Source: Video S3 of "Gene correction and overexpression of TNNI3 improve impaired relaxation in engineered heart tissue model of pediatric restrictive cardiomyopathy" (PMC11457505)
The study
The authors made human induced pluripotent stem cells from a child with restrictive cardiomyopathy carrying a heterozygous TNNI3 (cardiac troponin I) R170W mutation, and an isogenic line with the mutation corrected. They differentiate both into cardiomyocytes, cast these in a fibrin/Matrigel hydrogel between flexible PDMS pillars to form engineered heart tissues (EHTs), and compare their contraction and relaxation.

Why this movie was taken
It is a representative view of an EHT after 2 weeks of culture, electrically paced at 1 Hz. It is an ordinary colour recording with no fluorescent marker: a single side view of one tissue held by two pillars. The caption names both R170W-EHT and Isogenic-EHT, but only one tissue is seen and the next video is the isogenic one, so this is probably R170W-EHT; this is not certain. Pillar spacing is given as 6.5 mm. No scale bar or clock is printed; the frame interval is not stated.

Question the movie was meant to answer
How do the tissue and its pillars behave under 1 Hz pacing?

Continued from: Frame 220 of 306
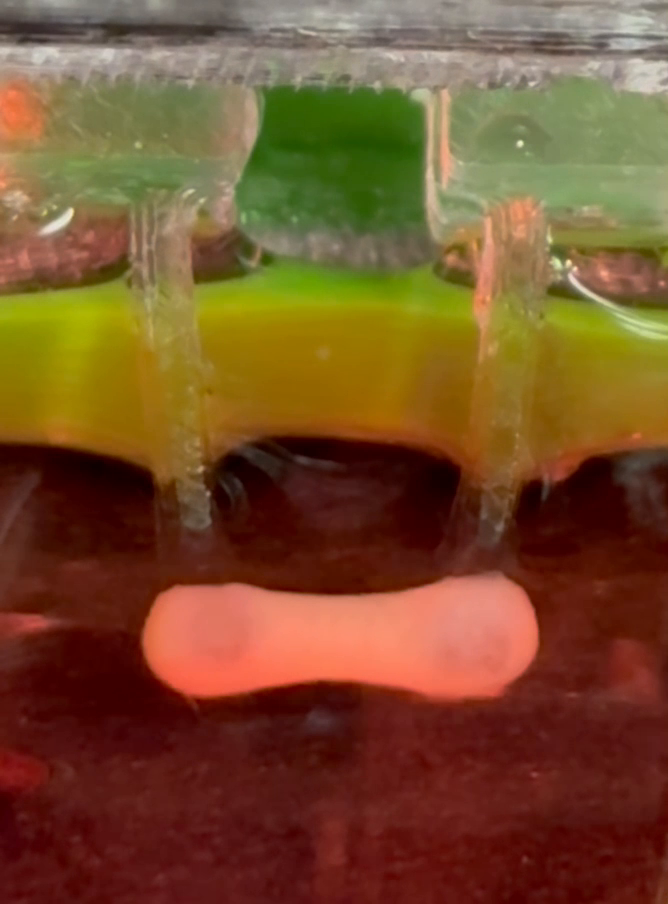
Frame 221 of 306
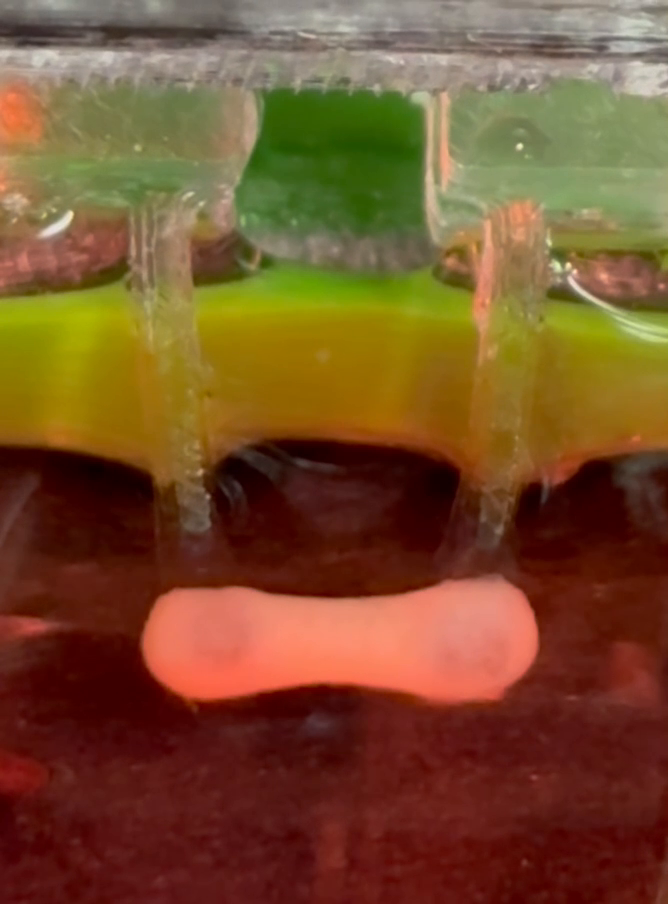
The tissue does not measurably change length over this single frame: both cuffs stay drawn in and the waist keeps its thickness. The tissue sits slightly lower, but the pillar supports and the medium surface shift down too, so this is probably camera motion rather than contraction.

An unchanged length while still short is what would be expected near the peak of the beat, when crossbridge force probably just balances the pull of the bent pillars and shortening speed falls toward zero. It also fits the peak predicted near frames 219-224. One frame is too brief to tell a true hold from the last slow part of shortening, however, and it adds nothing about how R170W affects relaxation.

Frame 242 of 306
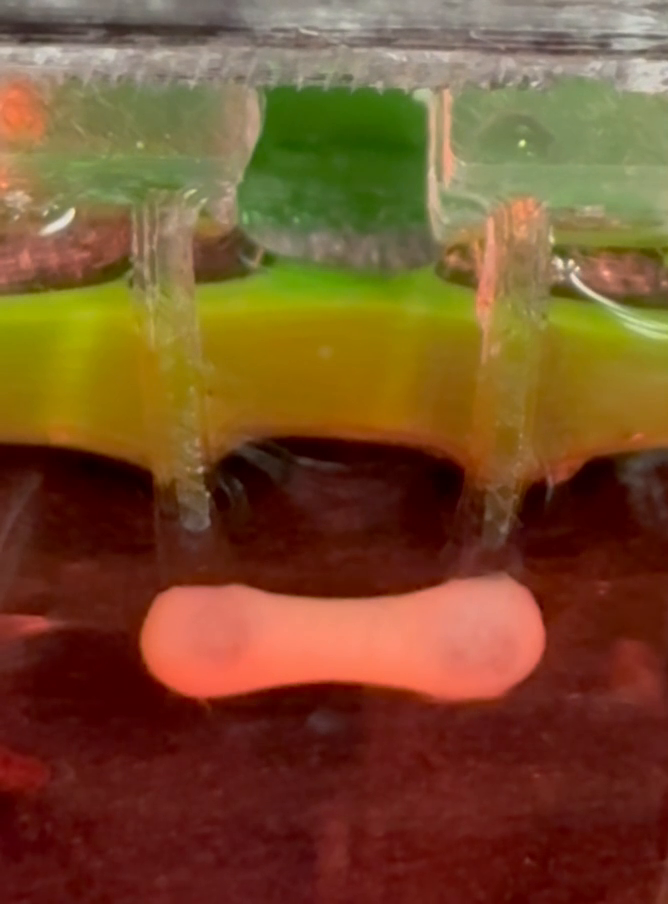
The tissue passes its contraction peak, relaxes to its long state and turns into the next shortening. It stays short until about frame 225, lengthens mainly between frames 226 and 236 to a maximum near frame 238, and by frame 242 has already shortened again by about 0.3%. The total recoil is about 2.5%. Allowing for a small sideways camera shift, both cuffs move outward relative to the pillar roots, and the lower pillars straighten.

The brief hold supports frame 221 being at the force peak. After it, calcium clearance and renewed troponin I inhibition probably let crossbridge force fall, so the bent PDMS pillars restretched the strip.

Most of the recoil takes about 10 frames, roughly a third of the beat. It ends about 0.6% short of the length reached near frame 206, and there is only a rounded turn of a few frames rather than a rest. The next contraction may therefore have begun before the strip had lengthened fully, although a slightly higher resting tension after this strong beat would look the same. Neither can be assigned to R170W from one tissue.

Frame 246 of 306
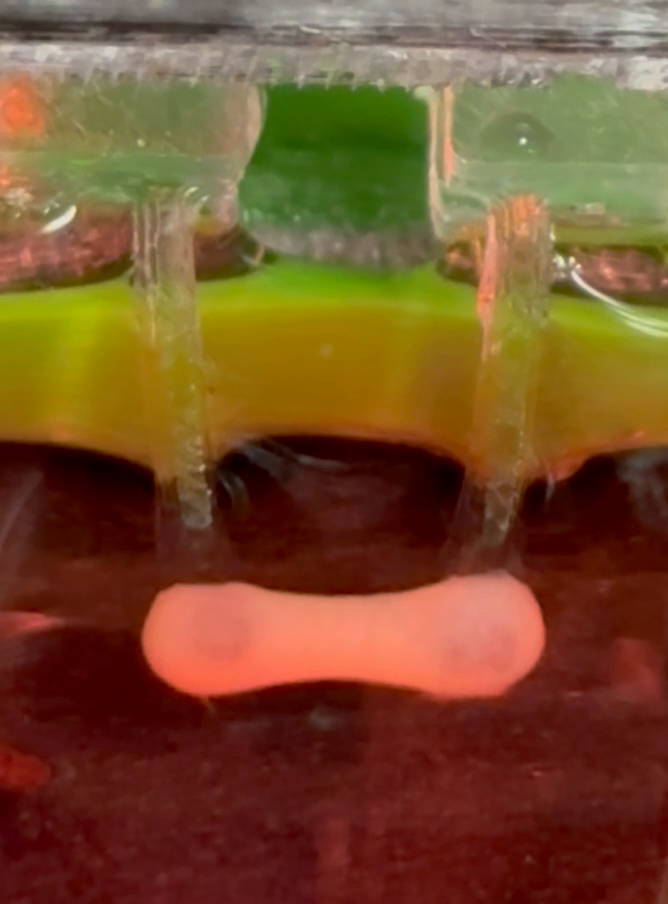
The tissue is in the shortening phase of its next contraction. The strip loses about 0.5% of its length over these frames, continuing the decline that began near frame 239, and the waist thickens slightly. The image appears to show only one cuff moving, but the camera is also drifting sideways; relative to the pillar roots both cuffs move inward by similar small amounts. The slight rise of the tissue is shared with the fixed parts and is camera motion.

The timing fits the cycle, since the last contraction began near frame 208 and this one follows about 31 frames later. Probably calcium is lifting troponin I's inhibition and crossbridges are attaching along the whole strip. So far the shortening is slow: the previous contraction had covered about half of its 3% stroke within a similar number of frames, while this one has covered less than 1%. That suggests a weaker beat, though its peak is not yet seen; R170W's effect on relaxation cannot be judged here.

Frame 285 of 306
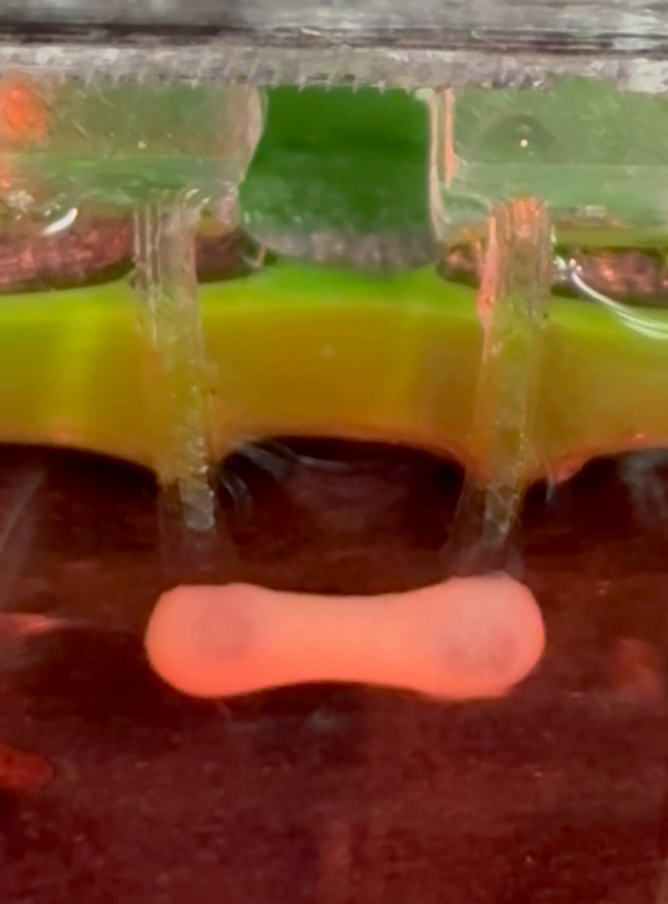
The tissue completes a weak contraction, relaxes, and then contracts strongly, so the rhythm continues late in the recording while the strength of the beats differs. The weak beat is shortest around frames 248-250, only about 1% below the long state near frame 238 and the smallest stroke in the recording so far. The strip then lengthens to a maximum around frames 263-268 and shortens by about 2.5% to a minimum near frames 278-282. Both cuffs move inward by similar amounts while the pillar roots keep their spacing. By frame 285 it is about 0.5% longer again, so relaxation has begun.

The smallest beat follows directly after the largest, near frame 221, and is itself followed by a large one. Such strong-weak-strong runs occur in heart muscle when calcium release alternates between beats, but earlier neighbouring beats near frames 100 and 131 were nearly equal, so this is not strict alternation. A slower second rhythm overlapping the regular beat, or some cells failing to respond to some pulses, could also produce it.

The peaks stay close to 30 frames apart, so no beat is missed. The large stroke shows that the tissue has not lost its force; whether R170W affects the unevenness or the relaxation is untested here.

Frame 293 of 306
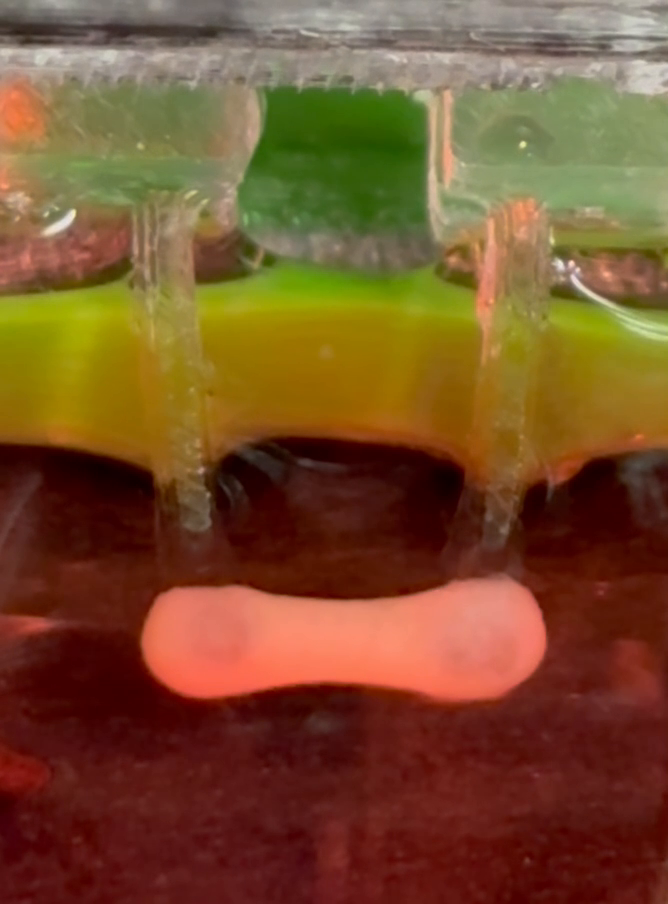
The tissue relaxes after the contraction that peaked near frame 279, confirming that frame 285 was at the start of this phase. It lengthens gradually by about 1.5% through frame 293. Allowing for a slight camera shift, both cuffs move outward by similar amounts while the pillar roots keep their spacing. Cardiomyocyte force is therefore probably falling along the whole strip, as calcium is cleared and troponin I again holds actin off, so that the bent PDMS pillars can restretch it.

The start of recoil falls about 60 frames, or two beats, after the one near frame 225, so the timing of relaxation as well as contraction stays locked to a roughly 30-frame cycle. The lengthening is a little less than the preceding 2-2.5% shortening, and no plateau is visible yet. The remainder may simply follow in the next few frames, so this is not evidence of incomplete relaxation from R170W.

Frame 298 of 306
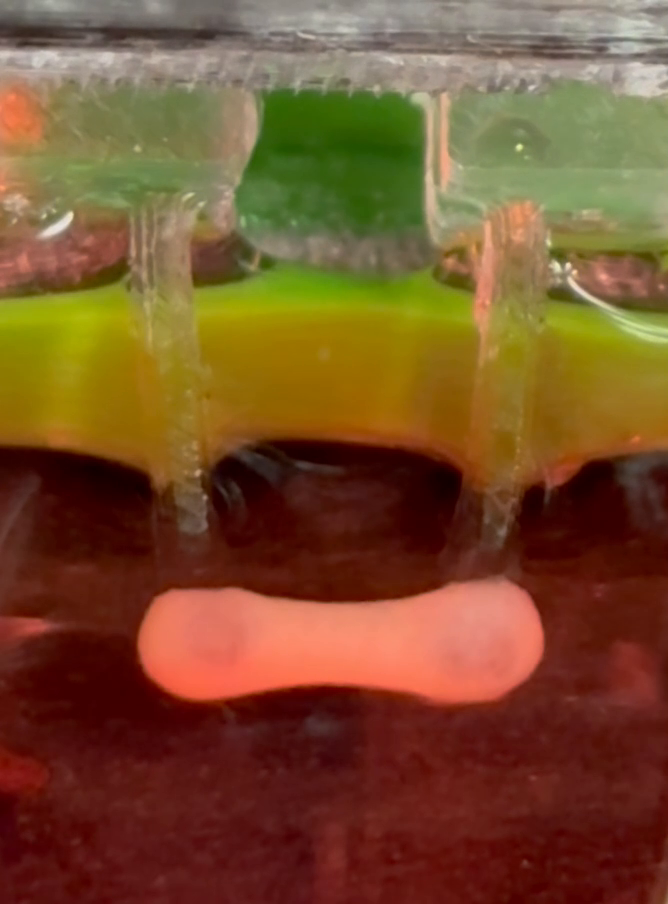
The tissue finishes relaxing and turns toward its next contraction. Once the sideways camera shift is discounted, the strip lengthens by about 0.5% more, reaching its longest length around frames 295-297, and is very slightly shorter by frame 298. Most of the recoil was therefore over by frame 293, and its total of about 2.5% matches the preceding shortening, so the pillars restretched the tissue to nearly the length it had around frame 265.

This long state falls about 31 frames after that one. Crossbridge force has probably dropped close to its diastolic level, with calcium low and troponin I again holding actin off, so the pillars' remaining pull is balanced by passive stiffness plus any residual active tension.

The longest length lasts only about three frames, so this is a turning point rather than a clear rest. After this strong beat the strip regains its earlier length before the next contraction, but the view cannot exclude a steady raised tone from R170W.

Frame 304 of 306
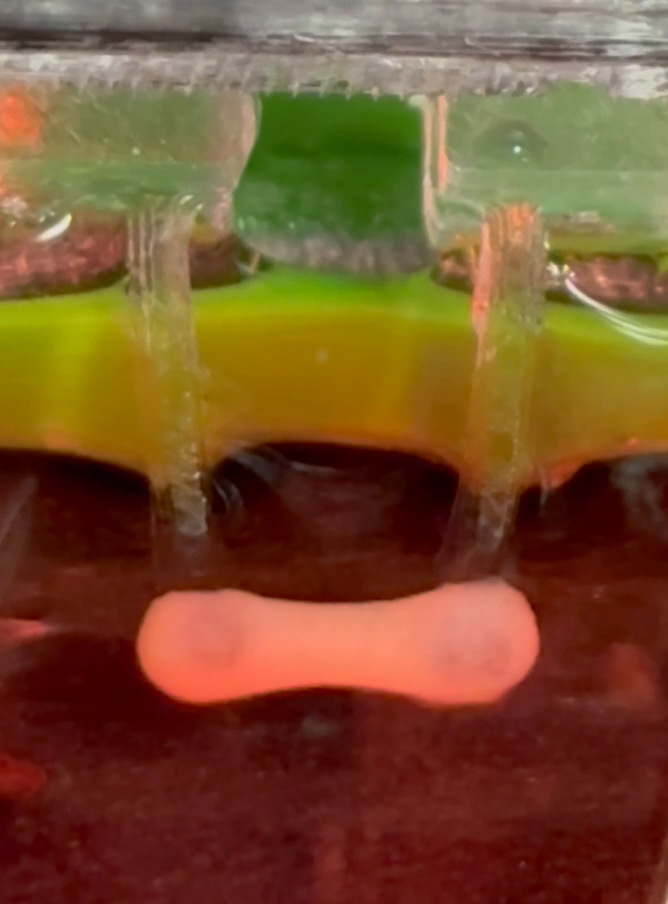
The tissue is in its next contraction. From about frame 298 it shortens steadily, by roughly 1% by frame 304, and the waist thickens. After allowing for a sideways camera shift, both cuffs draw inward relative to pillar roots that keep their spacing, one of them more than the other. The onset comes about 32 frames after the preceding one, which began just after frame 265.

Calcium is probably lifting troponin I's inhibition, and crossbridges are loading the nearly straightened pillars. The two ends need not move equally if the pillars differ in stiffness or attachment height, so this does not show local activation. The peak has not been reached, so this beat's stroke is unknown.

Across the movie, the beats follow a roughly 30-frame cycle, but their complete strokes range from about 1% to just over 3%, with strong and weak beats intermixed and no steady decline or lasting build-up of resting tension. The cells therefore appear to beat regularly in time and unevenly in strength. Whether R170W contributes needs comparison across several tissues of each genotype.

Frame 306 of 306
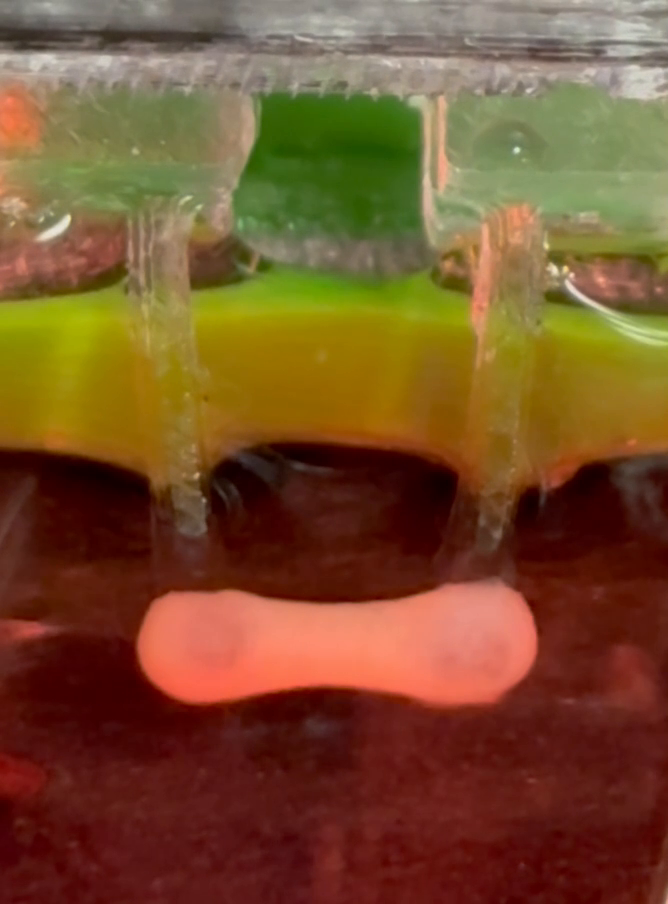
The tissue carries on the contraction that began near frame 298, shortening by roughly another 0.3-0.4% as the cardiomyocytes build force. The whole scene drifts sideways with the camera, which makes one cuff look still; relative to the pillar roots both cuffs move inward, one more than the other. The step is small, but it continues in the same direction and brings the shortening to about 1.6% in all, already more than the weakest complete beats.

Calcium is probably still lifting troponin I's inhibition, so more crossbridges attach and bend the pillars further. One strip loads both pillars, so the unequal movement more likely reflects unequal pillar stiffness or attachment than activation at one end.

The recording stops during this upstroke, so its peak and relaxation are not seen. It adds support for a beat regular in time, but nothing about how R170W affects relaxation.

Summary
Cardiomyocytes in this engineered heart tissue pull together on two elastic PDMS pillars. Presumably each pulse raises calcium and lifts troponin I's inhibition of actin, so crossbridges shorten the strip. As calcium is cleared, inhibition returns and the bent pillars restretch the tissue. Only the mechanical result is visible here.

The tissue beat about ten times, with both cuffs and both lower pillars moving inward and outward together while the pillar roots kept their spacing. It was shortest near frames 8, 42, 70, 100, 131, 161, 187, 221, 249 and 280, and longest near frames 27, 58, 86, 117, 147, 175, 206, 238, 265 and 296. The cycle averages about 30 frames, or 1 second if filming was near 30 frames per second. The beats were regular in number but uneven in strength: the nine complete contractions shortened the strip by about 2.8, 1.3, 2.0, 1.9, 1.6, 1.3, 3.2, 1.0 and 2.5%. Peaks were often rounded, while the long states were brief turns rather than rests. The recording ended during a new contraction, begun near frame 298, with no steady loss of stroke and no lasting build-up of resting tension.

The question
The movie answers this partly. Under pacing, the tissue shortens and re-lengthens about every 30 frames, and its pillars bend toward each other and recoil. No beat is dropped, but the response is not uniform; frames 206-280, with a 3.2%, a 1.0% and a 2.5% stroke in succession, show this best. Capture at 1 Hz is likely but not proven, because neither the stimulus nor the frame interval is shown, and spontaneous beating at a similar rate would look the same. Lengthening (about 8-12 frames for its main part) takes slightly longer than shortening (6-9), and there is no clear plateau, so this view cannot show whether the next beat cuts relaxation short. Force and absolute resting tension were not measured.

The companion side view of an isogenic tissue (Video S4) beats with the same 30-frame cycle but much more even strokes, about 1.6-2.1%, and its lengthening takes a similar 10-12 frames. So this pair gives no sign of slower relaxation here. It is one tissue of each kind, on different pillars, and this tissue's genotype is itself uncertain. The close-up pillar recording labelled R170W (Video S5) has nearly equal beats once its view is steady, so uneven strength is not a constant feature of the mutant. R170W strongly raises calcium sensitivity of force in skinned muscle fibres (PMC7077804), but its effect cannot be judged from this movie.

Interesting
First, beat strength varies about threefold while the timing stays near 30 frames. The waist and the pillars show the same variation and camera movement does not explain it, so I am confident that it is real. The variation looks like a slower component, of roughly 44 frames, added to the regular beat. It could be a second, spontaneous rhythm in part of the strip, cells that miss some pulses, or uneven calcium release; I am unsure which. Filming with a calcium indicator and a recorded stimulus, with pacing switched on and off, would separate these.

Second, nearly all the shortening occurs between the pillars, and the waist thickens by about 5% in the strongest beats (frames 27-42 and 206-221) while the cuffs hardly thicken. Strain therefore seems concentrated in the waist, where cells are probably best aligned and least held by the pillars. I am fairly confident of the pattern and unsure of its cause. Surface-bead tracking and sarcomere staining could map it.

Third, the pillars stay inclined inward even when the tissue is longest (frames 58 and 206). The strip may carry lasting tension from compacted matrix, non-muscle cells or crossbridges still active in diastole. I am moderately sure of the tilt, though refraction could exaggerate it, and unsure of its source. Adding a myosin inhibitor such as blebbistatin or mavacamten, then removing the cells, while tracking pillar position against unloaded pillars would help separate these sources.

